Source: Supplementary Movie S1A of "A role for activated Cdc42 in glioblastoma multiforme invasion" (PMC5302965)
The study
The authors change the level or activity of Cdc42 in human glioma cell lines, by knockdown or by doxycycline-inducible expression of wild-type, constitutively active or dominant negative forms, and examine cell shape, migration, invasion and growth.

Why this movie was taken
It is the uninduced control of a 3D spheroid assay. LN229 cells carry a doxycycline-inducible GFP-Cdc42 mutant (constitutively active or dominant negative; which clone is shown is not stated). Without doxycycline no GFP is expected, so the spheroid is followed in bright field; there is no fluorescent marker. It was grown on agarose to about 150-200 µm across, then embedded in Matrigel and kept at 37 °C with 5% CO2 (10x objective). Single panel, no scale bar. The printed clock (h:min:s) runs from 00:00:00 to 14:10:01. The methods say one image every 5 min; the number of distinct frames suggests nearer 10 min in this file.

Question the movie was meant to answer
Without induction, do cells move from the spheroid into the surrounding Matrigel, and if so, when and how?

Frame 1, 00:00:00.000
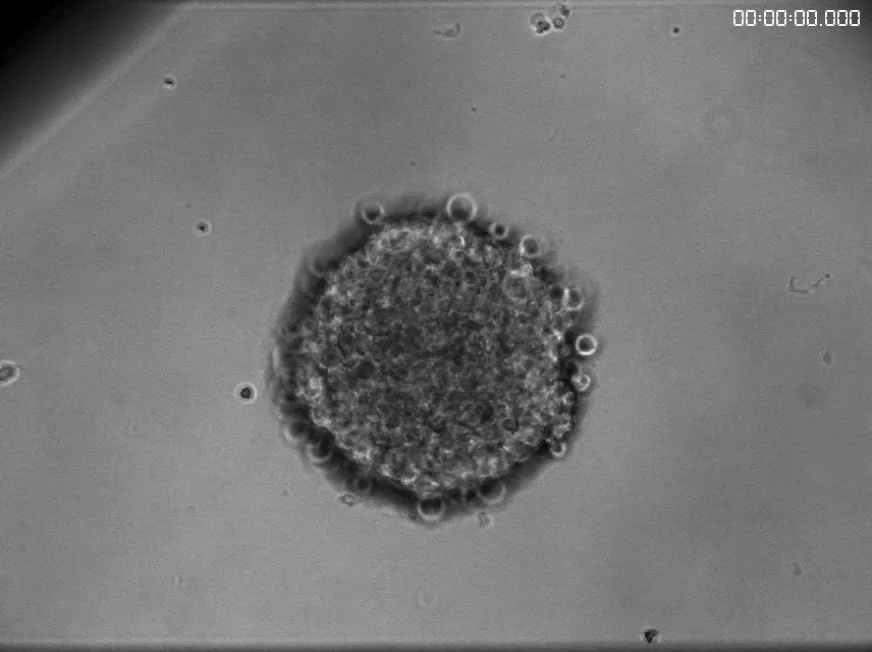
This LN229 spheroid is a miniature glioblastoma mass: hundreds or more cells held together mainly by cell-cell adhesion, because the agarose beneath them gave nothing to grip. Embedding changes that. Matrigel is rich in laminin and collagen IV, which glioma cells can bind through integrins. In other work, glioma cells invade such gels by extending actin-driven protrusions, anchoring them, pulling with actomyosin and often loosening the matrix with proteases. Cdc42 helps to set polarity and build those protrusions. Without doxycycline the mutant should be off, so only endogenous Cdc42 should be acting, and the movie asks whether these cells leave the mass by themselves, when, and whether singly or as a group.

At time zero the mass is compact and nearly round, and no cell has visibly begun to invade. Its cells are packed too densely to separate in the thick, dark interior, while smooth, rounded cells sit on its rim with no visible processes reaching into the gel. That rounding fits cells that have not yet spread on matrix, though some may be loosely attached, dividing or dying; bright field cannot tell. The few isolated round bodies in the surrounding gel were there from the start, so they are not evidence of invasion.

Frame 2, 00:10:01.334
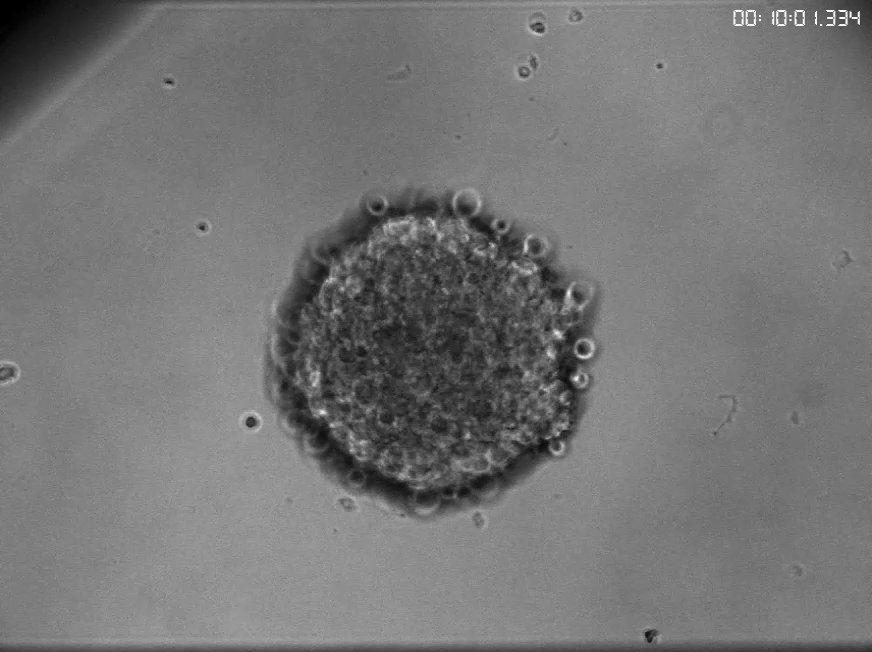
The LN229 cells have not begun to invade in these first ten minutes. The rim cells remain smooth and round, and those along the upper and right edges keep nearly the same order, with no visible process reaching into the Matrigel. A lag is expected: cells that have lived without matrix must first engage integrins, build adhesions and polarise their actin, which in other 3D invasion assays usually takes hours.

The pattern of cells within the mass has changed, and rim cells have shifted slightly. Because the overall outline is preserved, the spheroid has probably settled or turned a little, or the focal plane has moved, though some cell rearrangement is possible. One isolated round body beside the mass has moved by about its own diameter or more without elongating, while others stayed put; passive drift in incompletely set gel or overlying fluid explains this better than crawling.

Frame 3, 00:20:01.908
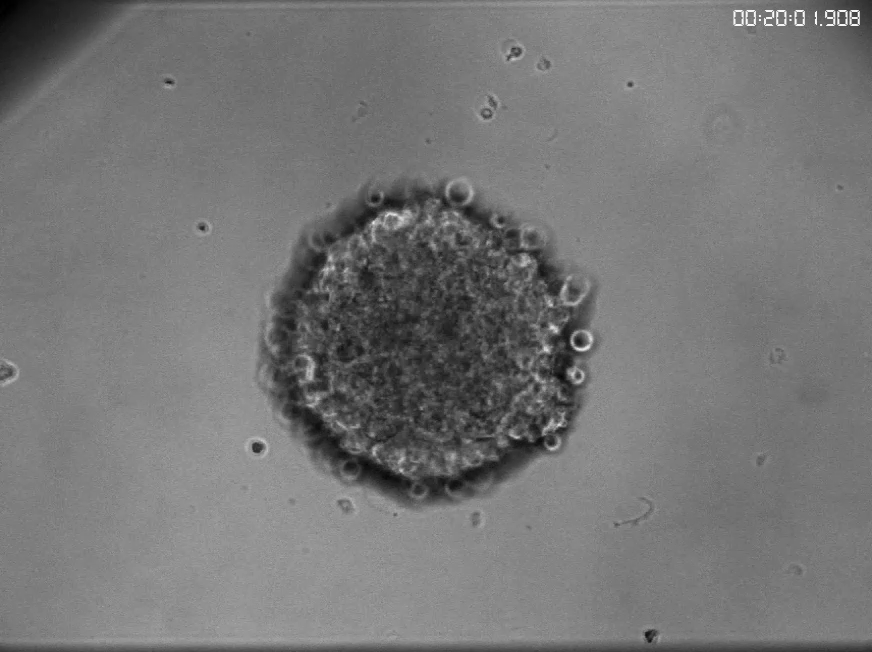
The LN229 cells are still in the lag before invasion: twenty minutes into recording, the rim cells remain rounded and no process reaches into the Matrigel. Those along the upper and right edges have kept their order and shifted together by less than a cell width, so the whole mass has moved slightly instead of individual cells crawling. The cell pattern inside has changed again, consistent with slight settling, rotation or a changed focal plane, although bright field cannot exclude local rearrangement.

The surroundings now strengthen the case for passive drift. Several isolated bodies above and to the right of the spheroid, along with a curved thread that is probably debris, have travelled broadly the same way, some by several cell diameters, while others stayed put. Shared motion that includes debris points to flow in overlying fluid or incompletely set gel. If the gel is still yielding, the rim cells may lack a firm anchorage to pull against, but that is a guess.

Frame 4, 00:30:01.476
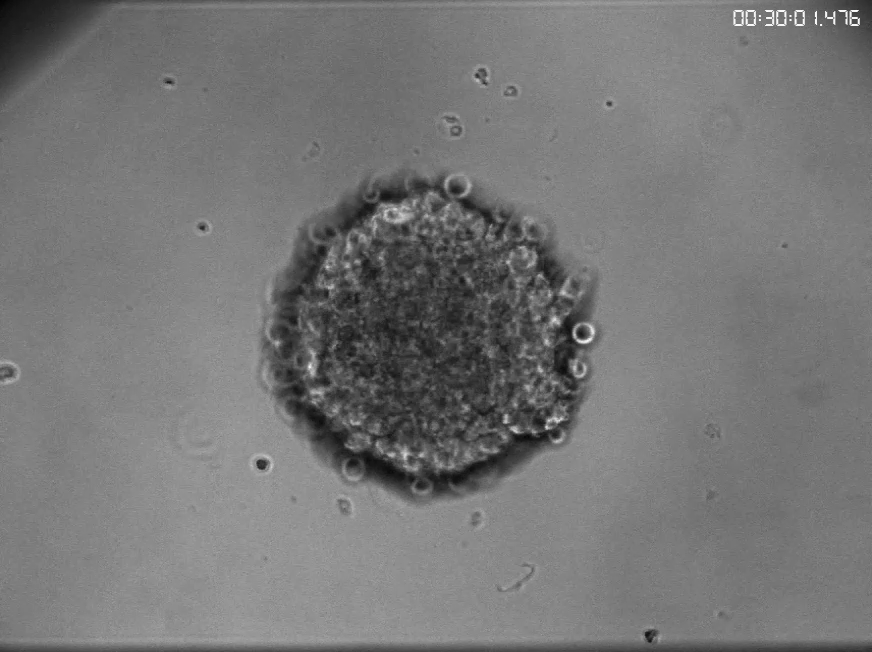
The LN229 cells are still not invading at thirty minutes. The rim cells stay rounded, keep their order and extend no visible process into the Matrigel. Most right-hand and lower rim cells have shifted the same way by a fraction of a cell width, which fits movement of the whole mass rather than crawling. A rounded cell near the upper right edge of the mass has become distinct while a neighbouring rim cell has blurred, so slight rotation or refocusing probably explains much of the changed interior pattern, though local rearrangement remains possible.

The surroundings are still moving: the debris thread has travelled nearly half a spheroid diameter, and bodies above and to the right have moved broadly the same way over shorter distances, while two on the left stayed put. Such unequal drift suggests flow that varies with height or position, with the stationary bodies probably held in set gel or on the dish. The spheroid itself barely moves, so it is probably resting on or held by something firmer, but that is not evidence of integrin adhesion.

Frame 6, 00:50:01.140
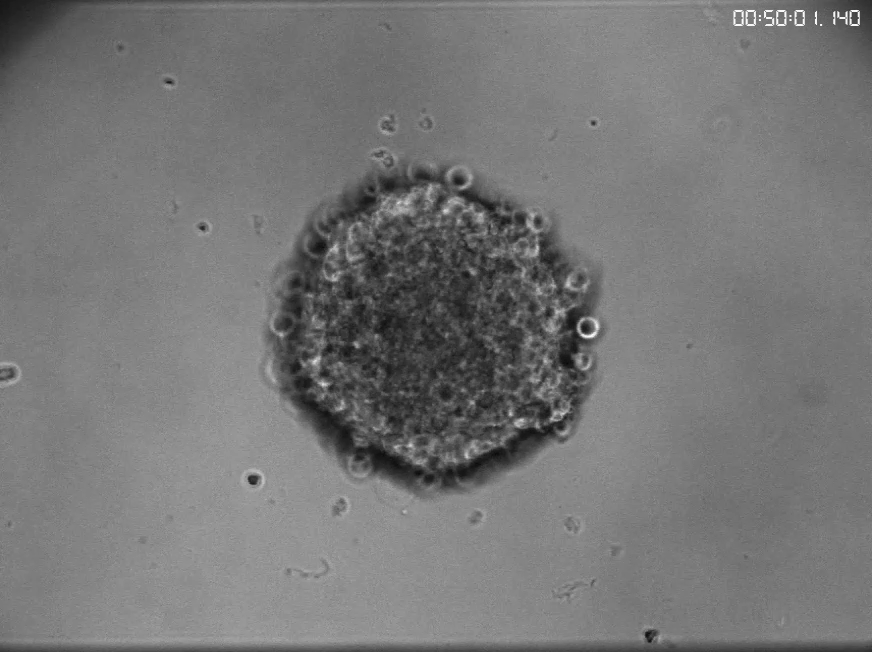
The LN229 cells are still in the lag before invasion at fifty minutes: the rim cells stay rounded, keep their order around the mass and send no visible process into the Matrigel. Those on the left, top, right and lower edges have all shifted the same way by a fraction of a cell width, so the mass is moving as a cohesive body. The upper-right cell noted last time has lost its distinct outline while its rim neighbour has sharpened again. That supports a slight tilt or focus change over cells exchanging places.

The debris thread has travelled more than half a spheroid diameter, and bodies above and to the right keep drifting past fixed ones. The spheroid is creeping roughly the opposite way, so that flow is not simply carrying it. Probably the flow runs at another height, while the mass settles or rolls slightly in weak support; active traction by its cells is not evident.

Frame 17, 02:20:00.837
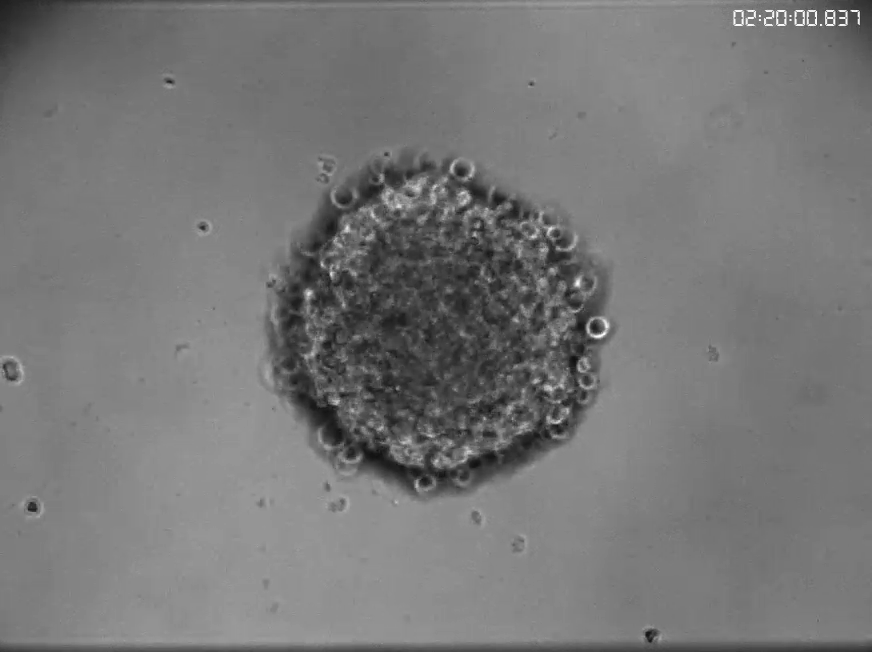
The LN229 cells are still in the lag before invasion at 2 h 20 min. Rim cells remain rounded, with no process or chain of cells reaching into the Matrigel. The mass's creep slowed sharply after about 0:50 and had largely stopped by 1:30, as expected if it settled passively into firmer support.

Since then the rim has changed more locally: more separate rounded cells show at the upper left, lower left and right, while the top and right landmark cells stay recognisable and lie slightly farther out. The surface cells may be loosening their contacts, and the mass may be flattening slightly, but a small roll or focus change could also expose hidden cells.

The small cluster now beside the upper-left rim drifted in from above and lodged by about 1:30, so it is not an escaped group. A pair of bodies that arrived just below it did not lodge; it has been sliding down along the left rim since about 1:40, again without elongating. A compact dark body below left sped away from the mass while others stayed fixed, so the surroundings still seem to flow unevenly.

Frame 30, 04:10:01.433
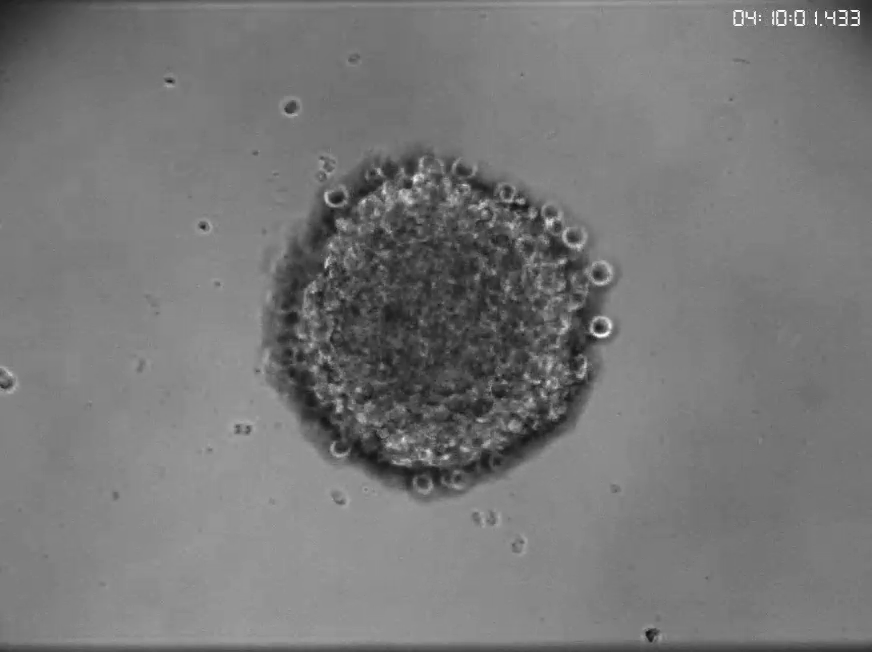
The LN229 cells are still not invading at 4 h 10 min: no rim cell has visibly elongated, no process or strand reaches into the Matrigel, and the mass has kept its overall size. At the upper right, one round cell moved outward by less than its own diameter, mostly by 2:50, then stayed put. A crawling cell would be expected to keep advancing or polarise, so a brief local shift at the surface, or a slight roll, fits better. The right-hand landmark cell stayed round throughout without visibly dividing, which makes mitosis unlikely and weak attachment or poor health more plausible.

Several rounded cells at the lower left and lower right have meanwhile faded from the outline. This weakens my earlier suggestion of general loosening and flattening and favours a roll or focus change.

The pair of bodies sliding down the left rim has now left it and drifted away below, still without elongating, while another body drifted in from above. Because the pair came in from above the mass in the first place, it is passing debris or loose cells in the flow and not an escape from the spheroid.

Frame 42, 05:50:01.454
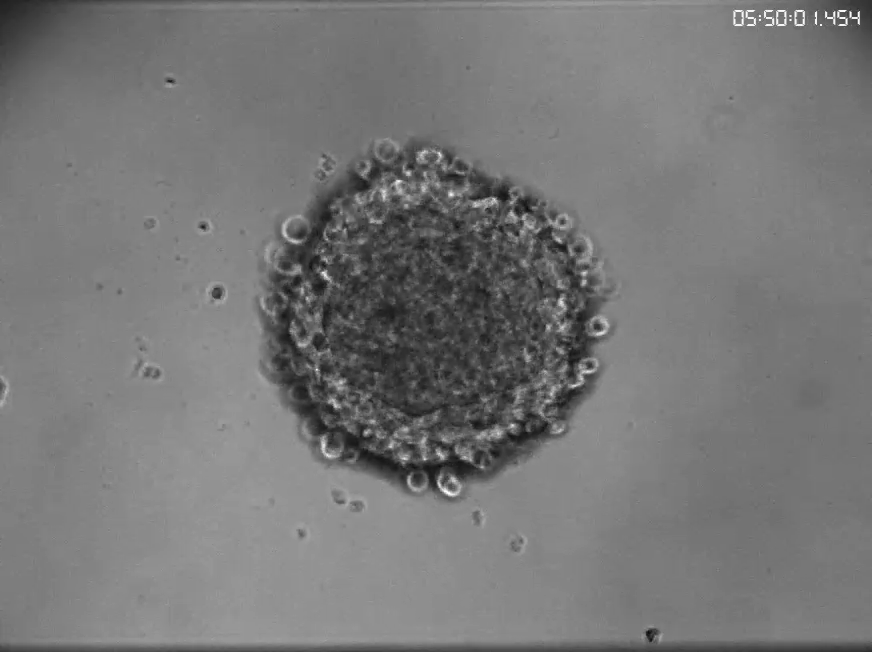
The LN229 cells remain in the lag at 5 h 50 min, with no elongated rim cell, process or strand reaching into the Matrigel and no overall enlargement of the mass. The surface has changed, mostly between 4:40 and 5:10: round cells became distinct along the left rim while the upper-right landmark blurred and the lower right-hand one stayed sharp. Gain on one side with loss on another again favours a small roll or tilt over general loosening.

Two of the emerging cells, at the upper left and top, look unusually large and pale. They may be swelling, blebbing or poorly attached, though defocus could also make them look hollow. The dark interior now stands out more sharply from the bright rim, which could reflect a tighter core under looser surface cells, or just a different optical section.

The dark body above left travelled quickly past the mass without elongating, then nearly stopped from about 5:00, so it has probably drifted passively and lodged rather than crawled.

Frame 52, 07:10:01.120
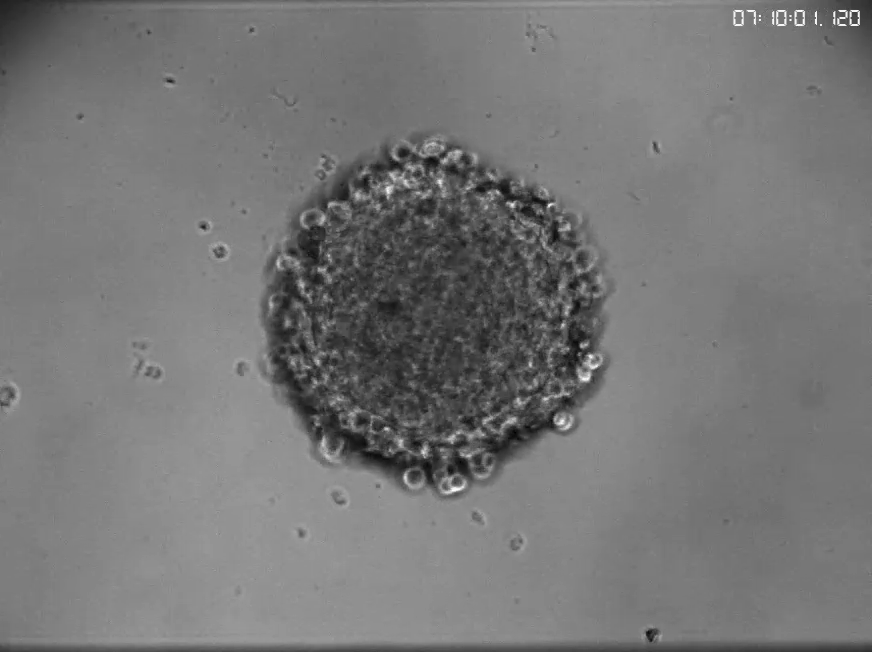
The LN229 cells still have not entered the Matrigel at 7 h 10 min: no rim cell carries an invasive process, no strand has formed, and the mass has not enlarged. Its surface keeps reshuffling without gaining ground. The large pale upper-left cell became hazy by 6:30, and by the end a smaller round cell sits slightly farther in. The right-hand landmark was lost between about 6:40 and 6:50, with no visible track into the gel. The thinner-looking rim and less distinct core suggest another roll or focal shift, which weakens my earlier swelling and tighter-core suggestions, though detachment or death of surface cells remains possible.

The lowest rim cell, already oval or overlapping another, now looks like two touching round cells. Division is possible, but two neighbours coming into clearer view would look the same.

Flow outside also persists: a dark body beside the left rim rose past fixed neighbours, mostly before 6:30, then stopped without elongating, and new debris drifted in above.

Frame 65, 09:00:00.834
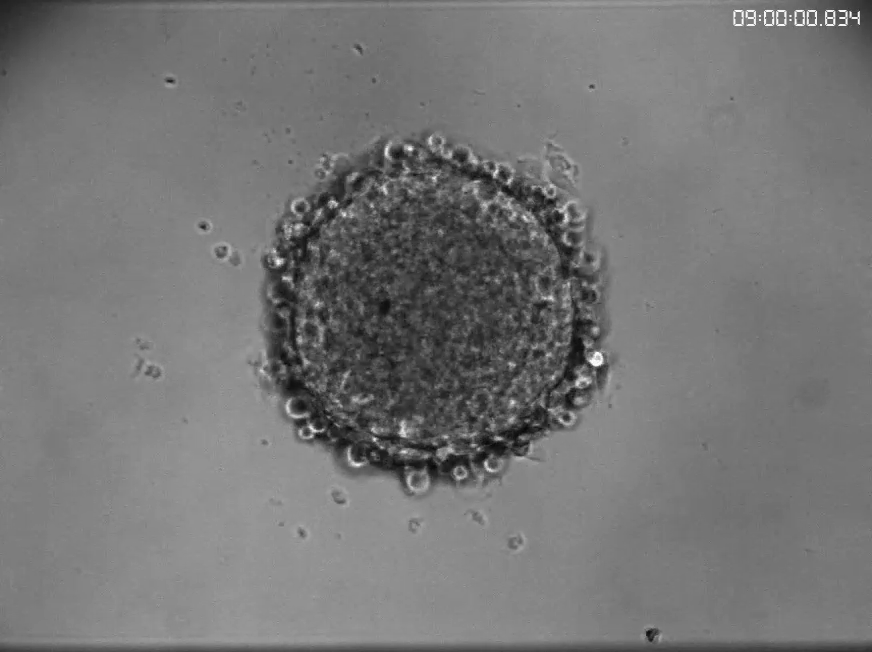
LN229 cells are now leaving the lag: between about 8:00 and 9:00, cells at several places on the edge start to push flat processes past the round surface cells. The clearest case is at the upper right, where a thin, ragged-edged sheet appears at the rim at about 8:00 and grows steadily, reaching about two cell widths by 9:00 while staying joined to the mass. Smaller flaps or pointed processes follow on the left flank, at the right-hand edge from about 8:30 and at the lower right from about 8:40. Stepwise growth from the rim, while nearby isolated bodies keep their places, fits active spreading better than drifting debris. Integrin adhesion and actin polymerisation are the likely machinery, with endogenous Cdc42 probably contributing. No cell has separated, and such thin sheets could be lying on a firm surface under the mass instead of entering gel.

Most rim cells are still round. The mass has also gained a smoother, darker edge, nearly complete by 9:00, with round cells outside it. This might mean a cohesive core under a looser coat, but a dark edge has lain at nearly this distance from the centre since the start, only about 6% closer in, and a dark spot inside has sharpened too. Settling, slight flattening or refocusing explains it at least as well as sorting.

One right-hand round cell stood out from the rim, mostly by 8:20, and then gained no ground; a small, very bright body now sits there, perhaps a shrinking or dying cell. The touching pair at the bottom is no longer distinct, which weakens the case for division.

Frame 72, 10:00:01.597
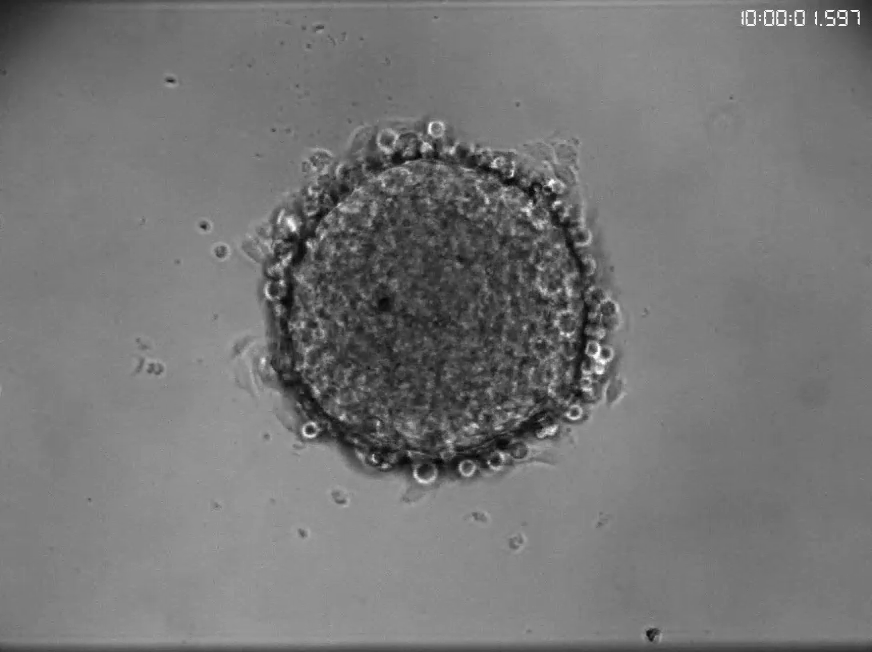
LN229 outgrowth is extending from its first few sites to much of the edge. Pale, fan-like or pointed extensions now reach beyond the round surface cells at the lower left, upper left, bottom and lower right as well as the upper right, and are most obvious by 10:00. Near the right edge, the pointed process of an hour ago has become a whole elongated cell lying just outside the round ones. Extension at many sites while neighbouring bodies stay put favours active spreading over drift. The likely machinery is integrin adhesion plus actin polymerisation, with endogenous Cdc42 and Rac contributing, though none is visible here. No cell has clearly separated, and such flat sheets could be spreading on a firm surface under the mass rather than penetrating Matrigel.

At the upper left, a fan reached a small loose body at about 9:30, and by 9:50 the body could no longer be told apart from the cell. The cell may have spread over it, stuck to it or taken it up.

The dark edge of the mass is at its smoothest and has widened by about 2%, while the coat of round cells has thinned; slight flattening, incorporation of surface cells or refocusing would fit. The bright right-hand body has become a small cluster, possibly fragmentation or newly exposed round cells.

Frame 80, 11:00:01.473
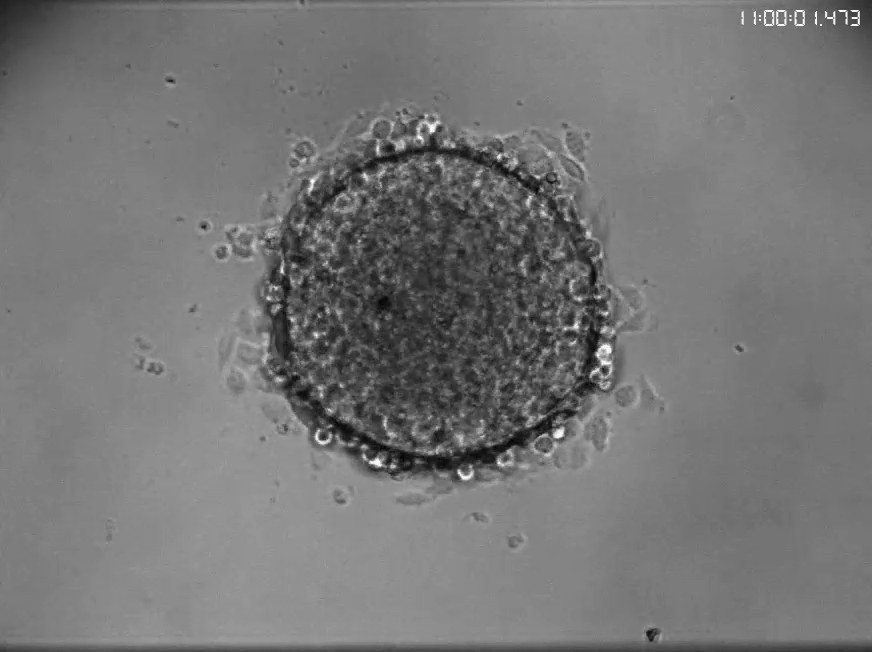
LN229 cells are now moving outward from the mass: the thin extensions of an hour ago have become flat, pale cell bodies around much of the rim. The clearest advance is at the lower right, where several cells emerged progressively from about 10:20. A round one and a pointed one there now lie about one to two cell widths out and look nearly or fully separate. A dark body drifted quickly up past this side while these cells kept spreading outward, so they are probably anchored and crawling, presumably through integrin adhesion, actin-driven protrusion and actomyosin pulling. They leave as individuals or loose groups, without a tight strand, though whether through gel or along a firm surface beneath is still unclear.

Fewer bright round cells remain at the bottom, consistent with some spreading. The core is slightly wider, which fits flattening or refocusing. At the upper left, a pale cell became a cluster of small round bodies by 11:00; division, blebbing or overlapping neighbours are all possible.

